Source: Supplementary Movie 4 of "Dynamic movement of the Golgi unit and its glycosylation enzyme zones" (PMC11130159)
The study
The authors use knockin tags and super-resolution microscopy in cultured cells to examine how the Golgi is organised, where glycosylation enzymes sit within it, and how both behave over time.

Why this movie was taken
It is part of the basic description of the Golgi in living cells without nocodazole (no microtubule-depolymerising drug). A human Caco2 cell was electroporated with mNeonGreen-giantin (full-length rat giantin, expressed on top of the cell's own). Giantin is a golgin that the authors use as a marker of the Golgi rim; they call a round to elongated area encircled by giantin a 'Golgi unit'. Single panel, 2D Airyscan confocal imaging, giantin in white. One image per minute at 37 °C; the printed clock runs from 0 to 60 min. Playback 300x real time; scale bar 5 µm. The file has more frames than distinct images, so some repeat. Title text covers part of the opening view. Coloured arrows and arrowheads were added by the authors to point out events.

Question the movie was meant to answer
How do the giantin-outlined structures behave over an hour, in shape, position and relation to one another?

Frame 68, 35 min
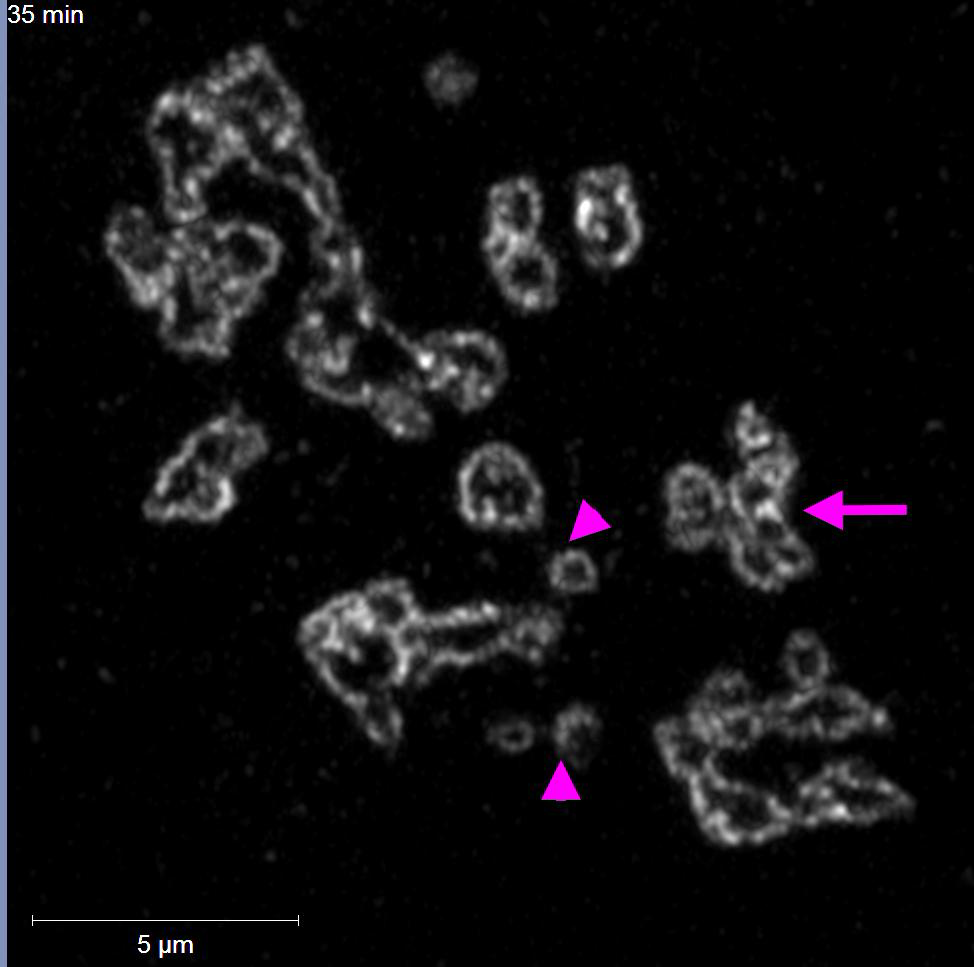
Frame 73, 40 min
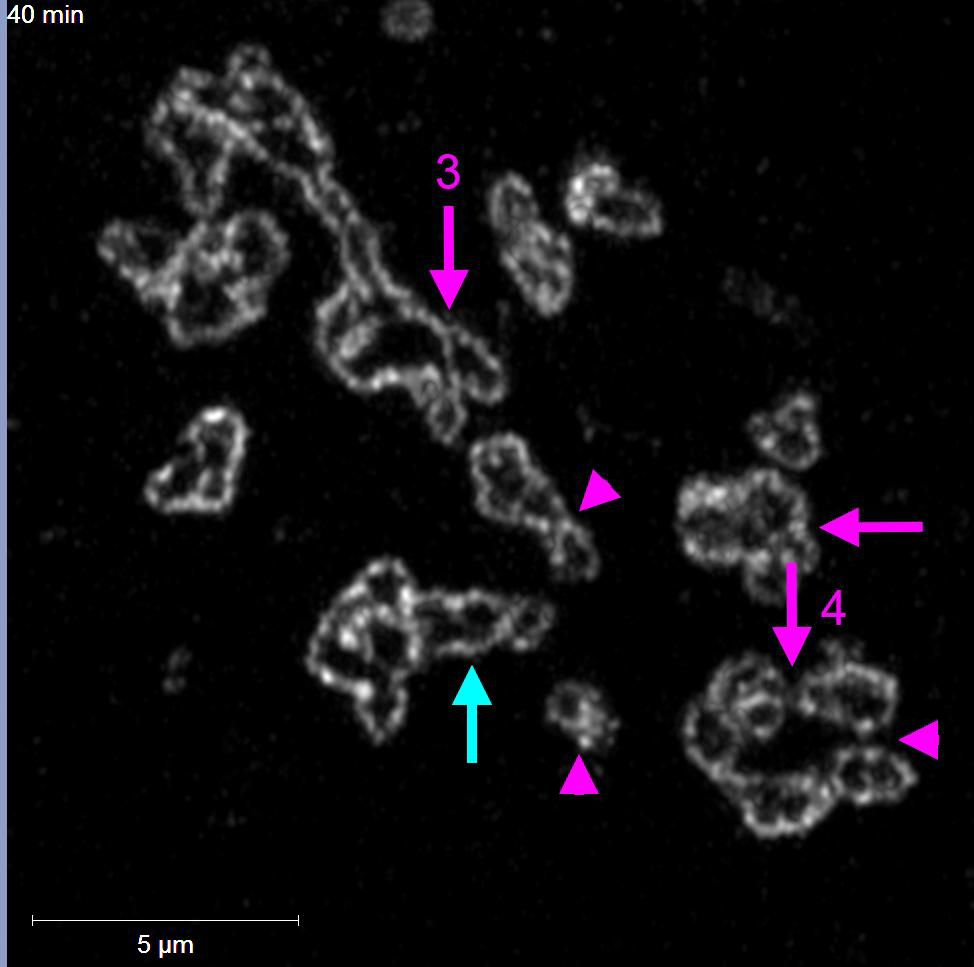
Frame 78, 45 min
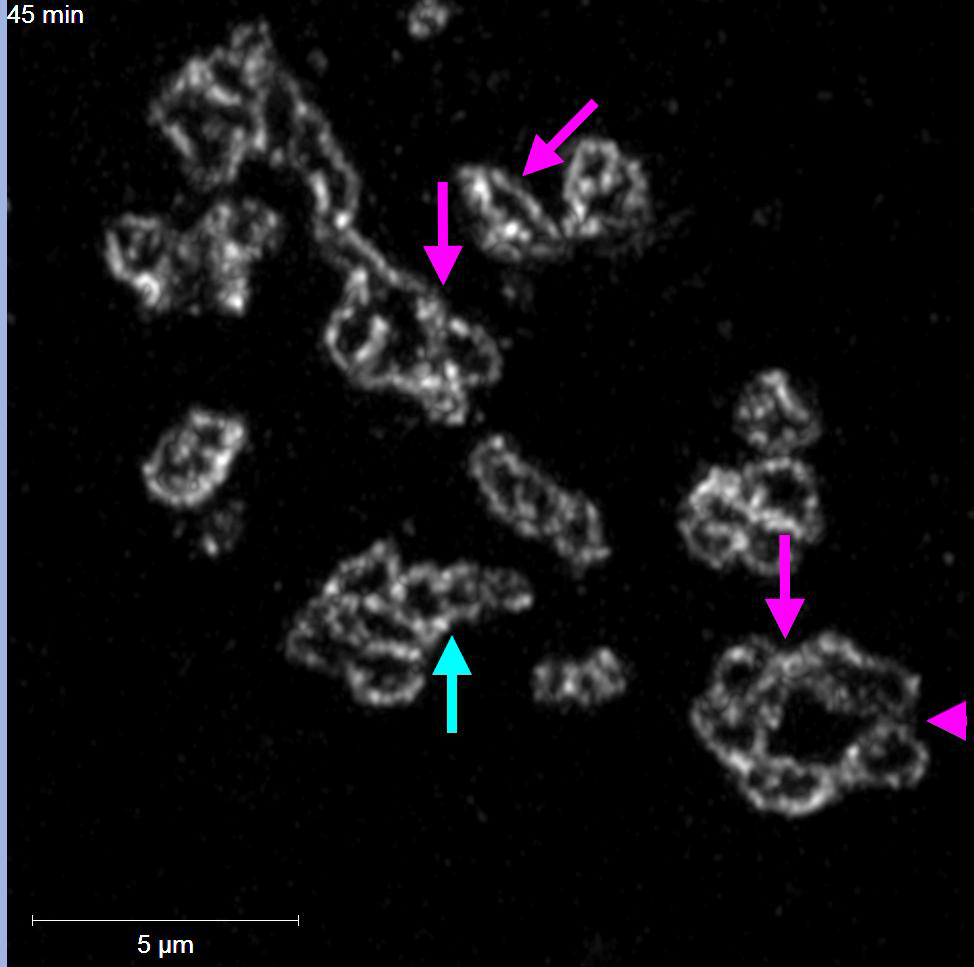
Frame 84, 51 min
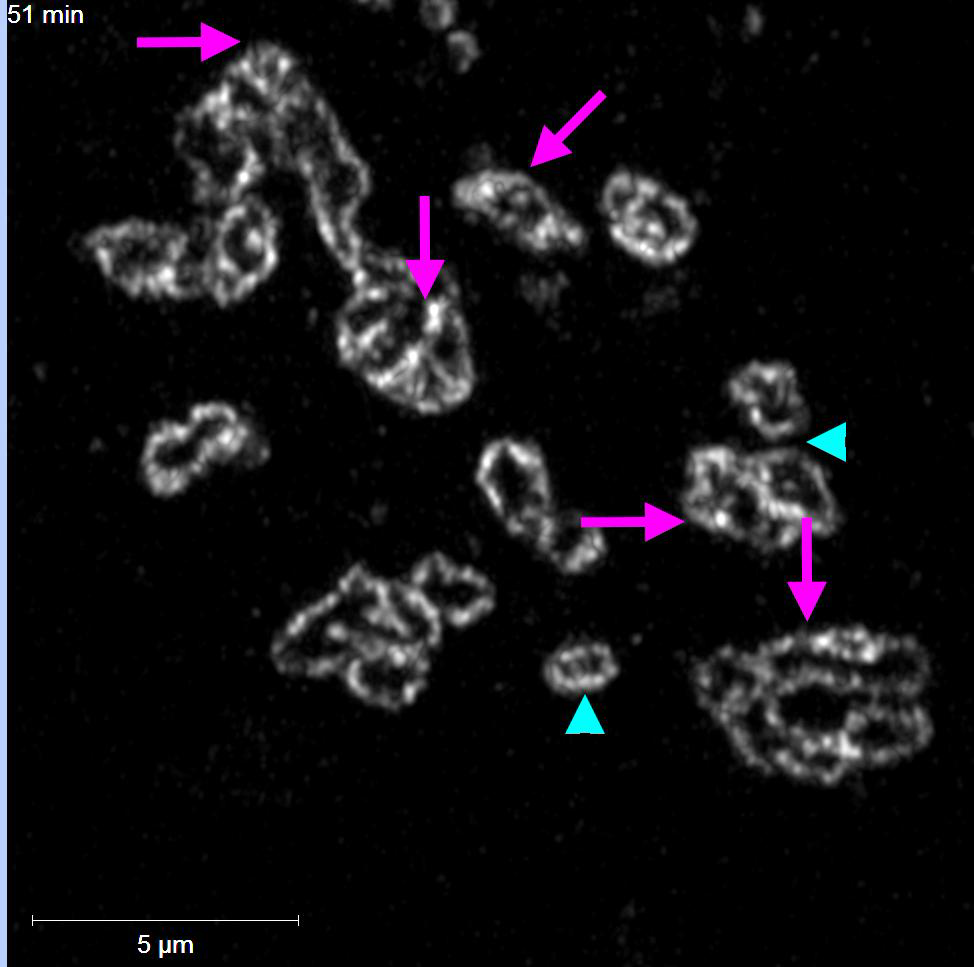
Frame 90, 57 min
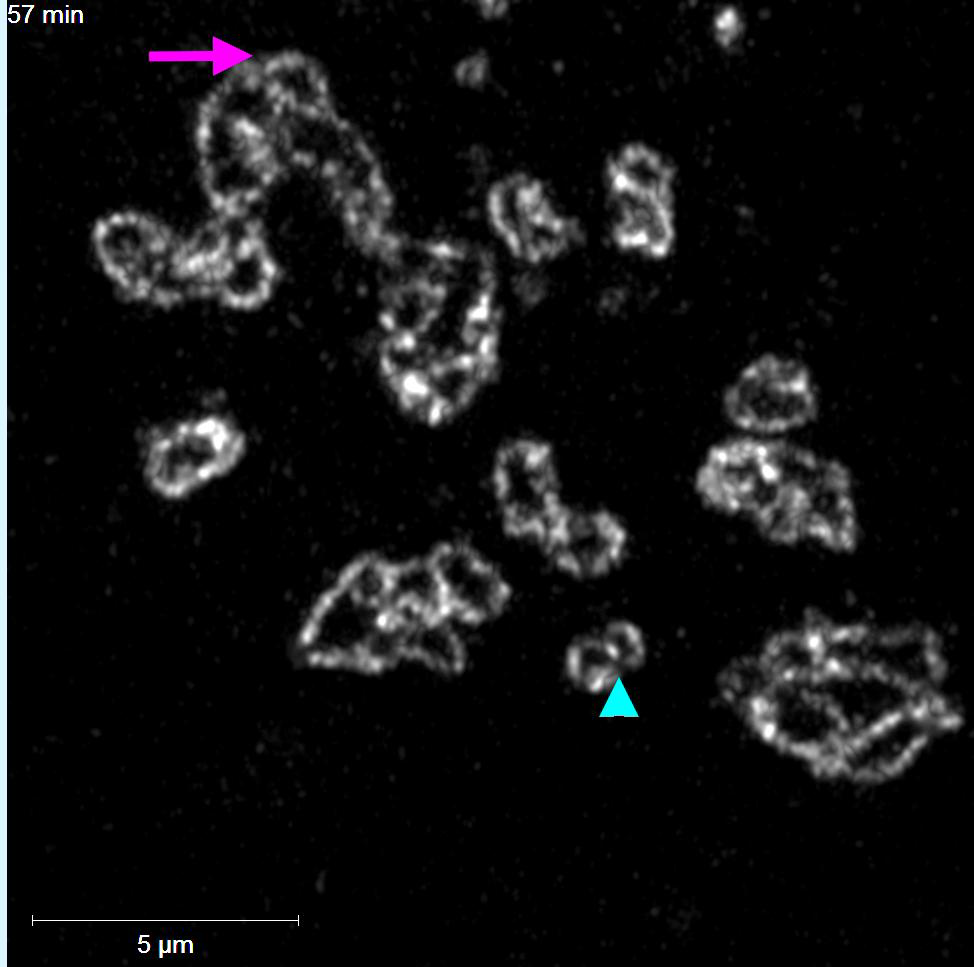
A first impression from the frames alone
Apparent mergers repeatedly reopen, as if units keep their identity. The isolated pair goes from figure-of-eight at 35 min to oval at 45 min, lobed again at 48-49 min and one rim at 51 min. The two small shed units go from contact at 37 min, to two rings at 44 min, to a shared oval at 51 min, to two bodies at 59 min. Recurrence of two lobes is hard to reconcile with complete, irreversible mixing of compartments. Either a boundary persists that this section sometimes fails to show, or fusion is transient and followed by division at a remembered place. This questions how many loss-of-line events counted as fusion are real.

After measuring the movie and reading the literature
Golgi units' merging line comes and goes
Two pairs of small Golgi pieces change between looking like one body and looking like two; the paper already shows in 3D that the dividing line can vanish and return before fusion, and this flat movie cannot tell whether these pairs fused or whether any line returned to the same place.

What could not be shown comes first. Whether these Golgi units fused, and whether a dividing line returned to the same place, needs a z-stack or a lumenal bleaching mark, and neither exists for this cell. My substitute measurements were not good enough to decide.

The changes of shape are real in part. In one of two pairs, the small one, two rings at 42-44 min become an oval at 51-52 min and two bodies by 58-60 min. In the other, two rings at 34-35 min lose a clear central line by 45 min; the outline is notched at 48, 49 and 52 min but to the eye does not become two closed rings, and it ends as one body. No frames repeat.

I first thought that the line's scatter after 44 min argued against a remembered place. A control removed that argument. A neighbour drawn as one body shows the same rise in scatter (difference 0.010, interval -0.047 to 0.066), circular shifting gives p=0.11, and a synthetic line added at the old place was recovered in 7 of 16 late profiles against 4 of 16 with nothing added. The test neither supports nor refutes memory. The oval's smaller area is no better: it lies just under the range of two-ring frames and an arrowhead hides some of its edge. Size shares reverse if the bodies are followed by continuity and match if they swapped sides unseen.

What remains is modest. A crescent of a second body lies beside the ring at 53-54 min, which suggests overlap or tilt in the small pair (2 frames), and the authors mark that pair as attachment then detachment, never fusion. So it does not count against their fusion events. A single neighbour also notches deeply (0.76 at 50 min), so notching alone is not evidence of a hidden boundary. A persistent or reopening line in the isolated pair stays possible.

The general phenomenon is in the source paper: a partition that appears and disappears repeatedly before two units fuse, shown in 3D for one pair. Of four other movies, one shows it clearly and one partly; in the other two I found none in the parts examined. A referee had raised the limits of 2D with one marker. Enzyme bleaching in other cells shows that contact need not mean full mixing (Fig. 7, N=5). Fusion followed by fission at the same or another site is an established Golgi transport model.

One caution survives: Fig. 5b dates this pair's fusion at 32-45 min and does not show 46 or 48-50 min, while the movie's fusion arrow runs to 56 min.

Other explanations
(1) Small pair truly fused for 1-3 min and divided again, at any place. For: clean oval rim in 2 of 2 frames, intensity conserved. Against: crescent beside the ring at 53-54 min; authors' attachment/detachment labels. About 35-40% for this pair. 
(2) Fusion then division at a remembered place. For: two bodies return in 1 of 2 pairs; shares match only if they swapped sides unseen (smaller body 0.35-0.47 before, 0.33-0.38 after). Against: shares reverse if sides are followed by continuity; no evidence from the isolated pair, but that test was insensitive (7 of 16 recovered). About 10%. 
(3) A boundary persists in the isolated pair and the section misses it. For: one plane; notches at 48, 49 and 52 min; cross-line contrast >=1.4 in 11 of 16 late frames. Against: no two closed rings by eye; one body at 59-60 min; other units also give such lines. About 25% for this pair. 
(4) Noise, display scaling or repeats. Against: bright structure, no repeats, scaling jump only from frame 90. About 3%. 
Rivals concern different pairs and overlap; they need not sum to one.

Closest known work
PMC11130159 (source, opened), nearest: the same phenomenon, a partition that repeatedly disappears and returns before fusion, in 3D at seconds. Differs: it does not ask where the line returns, and shows return before final fusion rather than division after a one-rim minute. 
PMC3397496 (opened, passages): kiss-and-run review; fusion then fission at the same place (symmetric) or another (asymmetric). Differs: transport model between Golgi compartments, not lateral merging of units. 
PMC9263219 (opened, passages): ribbon as an equilibrium of forming and cleaving connections between stacks; no partitions inside giantin rims. 
PMC6732663 (opened, passages): giantin knockdown speeds enzyme diffusion 2.3-fold, read as giantin keeping stacks independent; FRAP and EM, no reopening. 
PMC6294550 (search abstract only): giantin used to identify en face and side views. 
Left as new: only an undecided possibility in one pair, that two units shared a rim and then divided.

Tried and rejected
Absence of position memory as evidence against the first reader: withdrawn. The control unit changed equally, circular shifting gave p=0.11, and an added line was found in only 7 of 16 profiles. 
Smaller area at the oval stage as evidence of overlap: withdrawn. Area sits just below the range of two-ring frames, the arrowhead hides some pixels, and I had compared it with the largest two-ring frames. 
Mask waist: weak, since the obvious figure-of-eight at 34-35 min scored 1.00. 
Cross-line contrast as proof of a partition: rejected, since other units pass 1.4 too; the right partner is not a clean control because the authors mark division and refusion in it. 
Intensity share as identity tag: ambiguous if the pair turned unseen; thresholds vary between frames. 
Failed tracking ('mid' unit, last frame of isolated pair) was dropped; one script was rerun after an error.

